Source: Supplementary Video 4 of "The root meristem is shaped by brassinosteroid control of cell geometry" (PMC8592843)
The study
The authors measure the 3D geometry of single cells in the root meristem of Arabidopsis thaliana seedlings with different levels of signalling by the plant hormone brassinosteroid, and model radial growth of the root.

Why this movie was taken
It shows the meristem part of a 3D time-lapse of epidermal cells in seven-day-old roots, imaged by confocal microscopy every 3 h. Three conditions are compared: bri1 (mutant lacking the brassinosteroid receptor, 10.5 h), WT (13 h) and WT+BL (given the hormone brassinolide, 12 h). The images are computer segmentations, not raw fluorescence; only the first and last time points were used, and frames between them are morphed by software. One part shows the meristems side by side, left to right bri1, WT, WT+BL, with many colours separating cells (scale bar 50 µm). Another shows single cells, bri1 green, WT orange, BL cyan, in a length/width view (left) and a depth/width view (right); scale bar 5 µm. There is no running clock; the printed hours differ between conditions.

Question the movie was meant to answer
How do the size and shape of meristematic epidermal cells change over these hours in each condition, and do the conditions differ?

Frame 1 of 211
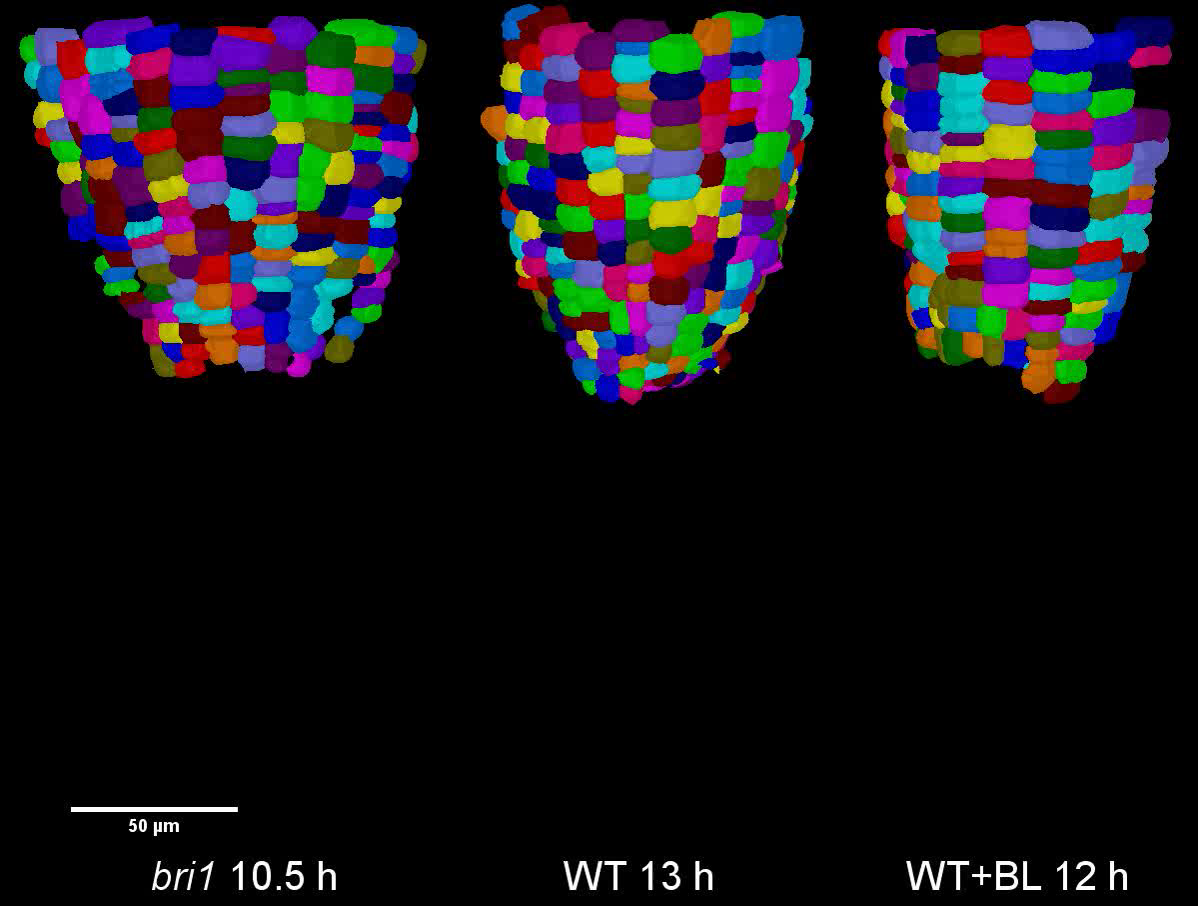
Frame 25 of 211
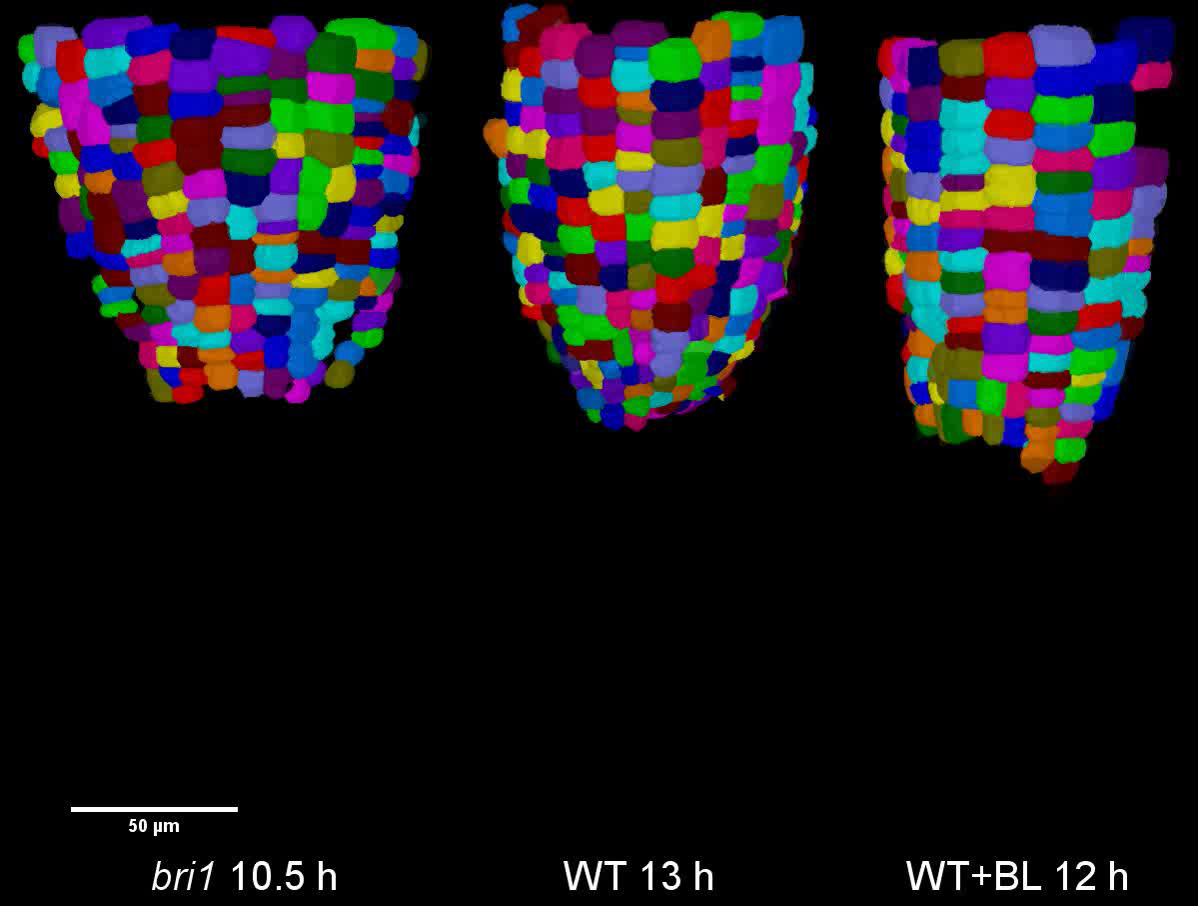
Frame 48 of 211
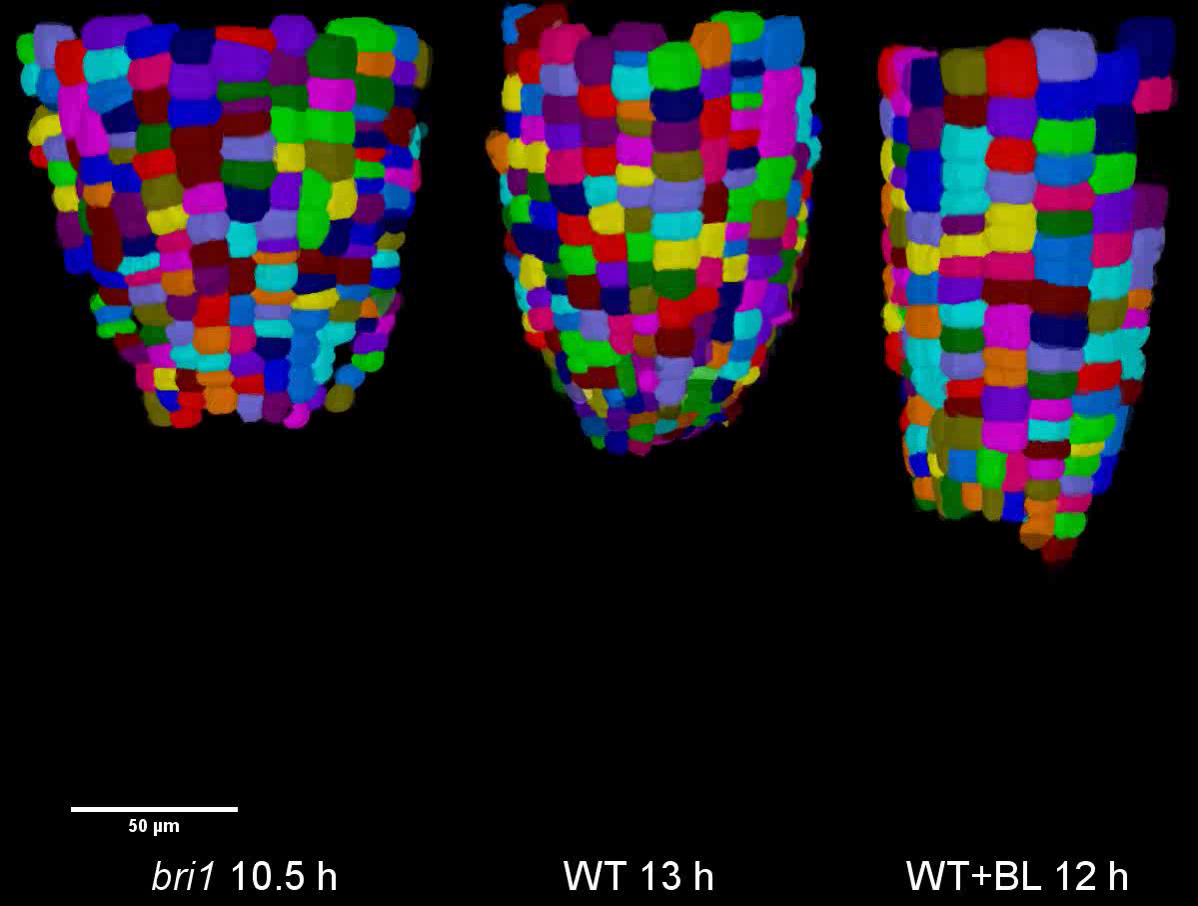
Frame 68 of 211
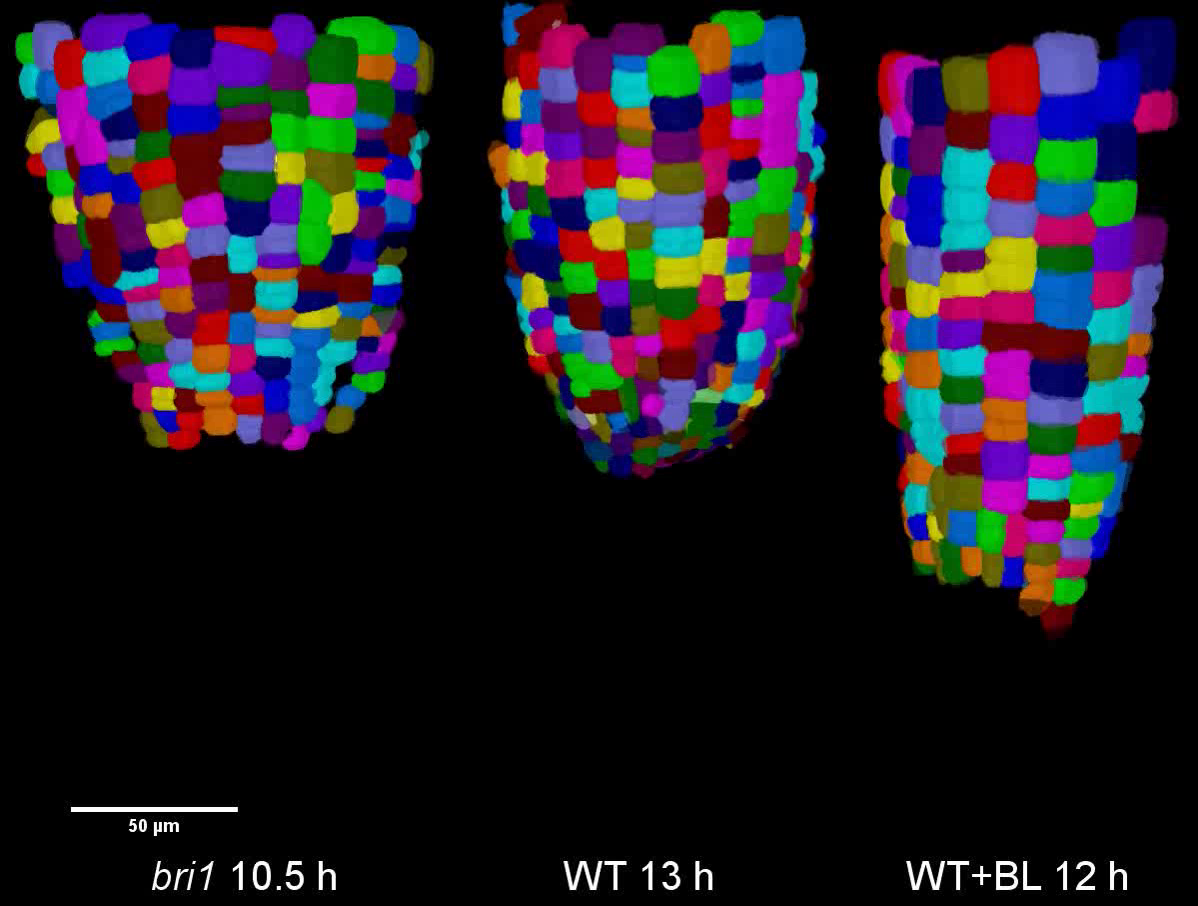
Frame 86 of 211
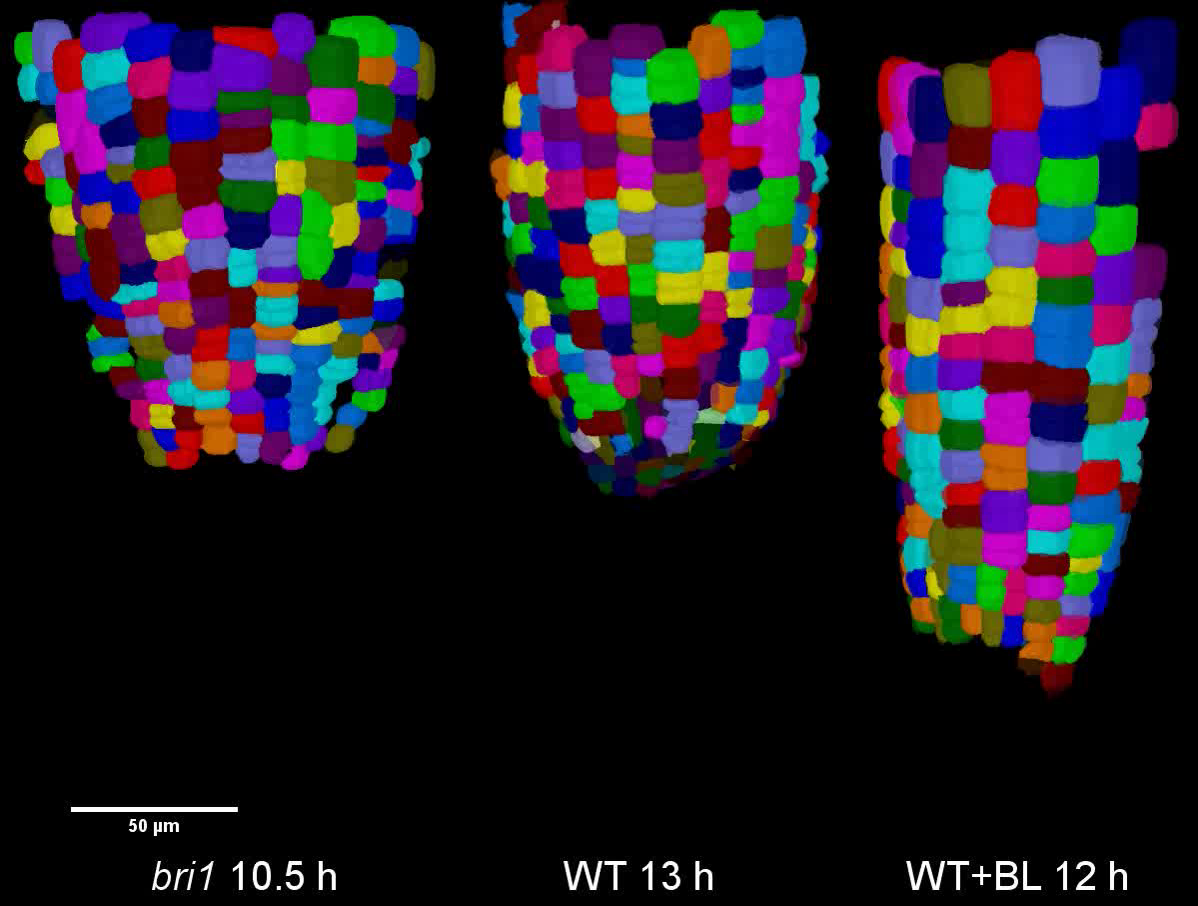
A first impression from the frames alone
Growth anisotropy is graded with signalling: width gained per unit lengthening falls from bri1 to WT to brassinolide. Seen: length rises about 1.33-fold in bri1, 1.5-fold in WT and 2-fold with hormone, while cells widen by only about 6%, 4% and 2%. As log strains, width gain per unit length gain is about 0.2 in bri1, 0.1 in WT and 0.03 with hormone. bri1 widens most despite the shortest recording. Inference: brassinosteroid may tune wall-yielding direction as well as rate; wall loosening equal in all directions would raise width too. The width gains are close to segmentation error, so the grading is less certain than the lengthening.

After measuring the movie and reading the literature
Brassinosteroid lengthens root cells more than it widens them
In one root given a plant steroid hormone, front-facing cells about doubled in length in half a day with no average widening, but the claimed extra widening in the hormone-blind mutant compared with normal roots is weak here and runs the opposite way in the authors' own 3D measurements.

The tests this claim needs, replicate roots and 3D growth tensors, could not be run: there is one root per condition and the 4D table was not available. The published 3D widths go against its middle step.

What is seen: I tracked 326 of 385 coloured objects between the two real time points (frames 1 and 130; the rest is software morphing). Median length rose 1.33-fold in bri1, 1.50-fold in WT and 2.00-fold with brassinolide, and median width 5.8%, 3.6% and 0%. The reader's numbers are good. Among viewer-facing cells, about 51 of 67 bri1, 29 of 47 WT and 13 of 36 hormone-treated cells widened.

Is it graded? Width strain per length strain is 0.19, 0.08 and 0.00 from outlines, and 0.16, 0.11 and 0.00 from cell centres. Hormone differs from bri1 by both methods, and from WT only by centres. bri1 and WT are separated marginally by outlines and not by centres. With all cells, WT and hormone ratios are equal (0.035, 0.036). Within bri1 the ratio also falls as cells lengthen more, and width and length strain are uncorrelated. So part of the grading is a small width gain divided by a larger length gain.

The paper measured these roots in 3D. Brassinolide lowers width growth relative to WT, and bri1 cells widen significantly more slowly than WT. Ratios inferred from those plots put WT highest, not bri1. bri1 gains depth faster in non-hair cells, which the sleeve view cannot show. The conflict may come from definition: the authors measure through the cell's centre, the movie shows a silhouette. The WT example cell gains 4% in outline and 15% in cross-section, reversing its order with bri1. That is one cell per condition, so inferred.

The broad conclusion, that brassinosteroid raises growth anisotropy, is the paper's own, with an anisotropy map in Fig. 3e and a microtubule and wall discussion; later work repeats it. The cause, directional wall yielding, is untested here.

One lead remains: the hormone-treated root starts narrow below and wide above, yet its central cells do not widen as they move up, implying a changing profile. It rests on one root. Video 3 shows the same roots, and its strongly stretched cells show no grading; Video 2 was unusable. Nothing is independently repeated.

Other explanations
1) The ratio falls largely because its denominator grows while a small width gain stays about fixed (about 50% as a major contributor). For: within bri1 the ratio falls from 0.29 to 0.11 as lengthening rises; width and length strain are uncorrelated in all three conditions (Spearman 0.05 to 0.16, p > 0.28). Against: at matched lengthening (log 0.35-0.55) width strain is 0.062 (n 20), 0.034 (n 30), -0.035 (n 5) for bri1, WT, BL, the same order, with overlapping errors.
2) True three-step grading of growth direction in width (10-15%). For: same order by outlines and centres. Against: bri1-WT interval by centres includes zero, all-cell WT and BL equal, published 3D widths reverse bri1 and WT.
3) Non-steady profile after hormone addition (25%, can add to the main one). For: BL cells are 17.4 um wide above and 11.4 um below at the start, yet do not widen as they move; the text says BL was added and roots exposed for 12 h. Against: one root, no untreated baseline of that root, and projection affects widths.
4) Segmentation or projection error alone (10% for BL versus bri1, about 60% for bri1 versus WT). For: 1 px is 3%; per-cell scatter 8-10%; inset order flips with view. Against: BL versus bri1 holds by both methods.
5) Different division planes: unlikely; the paper saw no epidermal divisions in other directions, and daughters keep one label.

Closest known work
PMC8592843 (source, opened): nearest; same roots; reports growth anisotropy rising with BR and lower width growth with BL; differs in that WT, not bri1, widens fastest. What is left as new: only the width-per-length ratio from projected outlines, whose bri1-WT step is not supported. PMC13103426 (2026, passages opened): states that BR promotes anisotropic cell expansion, citing Fridman 2021 and Graeff 2021; studies AGP and EXO-LIKE genes. PMC5394764 (2017, passages opened): bri1 brl1 brl3 mutants have reduced cell elongation and extra radial formative divisions; no growth strain by direction in the passages read. PMC11768545 (2025, abstract opening only): 24-epibrassinolide makes hypocotyl walls softer but less extensible; not root, not direction. Graeff 2021 was searched for and not found.

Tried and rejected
Whole-sleeve bounding boxes: WT tip cells vanish and WT is clipped. All-cell averages: rim cells are foreshortened, so central cells were preferred, but the all-cell result goes against a WT-BL difference and is reported. Video 3: same roots, most low-stretch WT and BL cells lost. Video 2 diameters: unusable (a check failed). A check failed on a formatting error and was rerun as a check, whose last block (inset scale bar) also failed; insets were measured as ratios in a check.

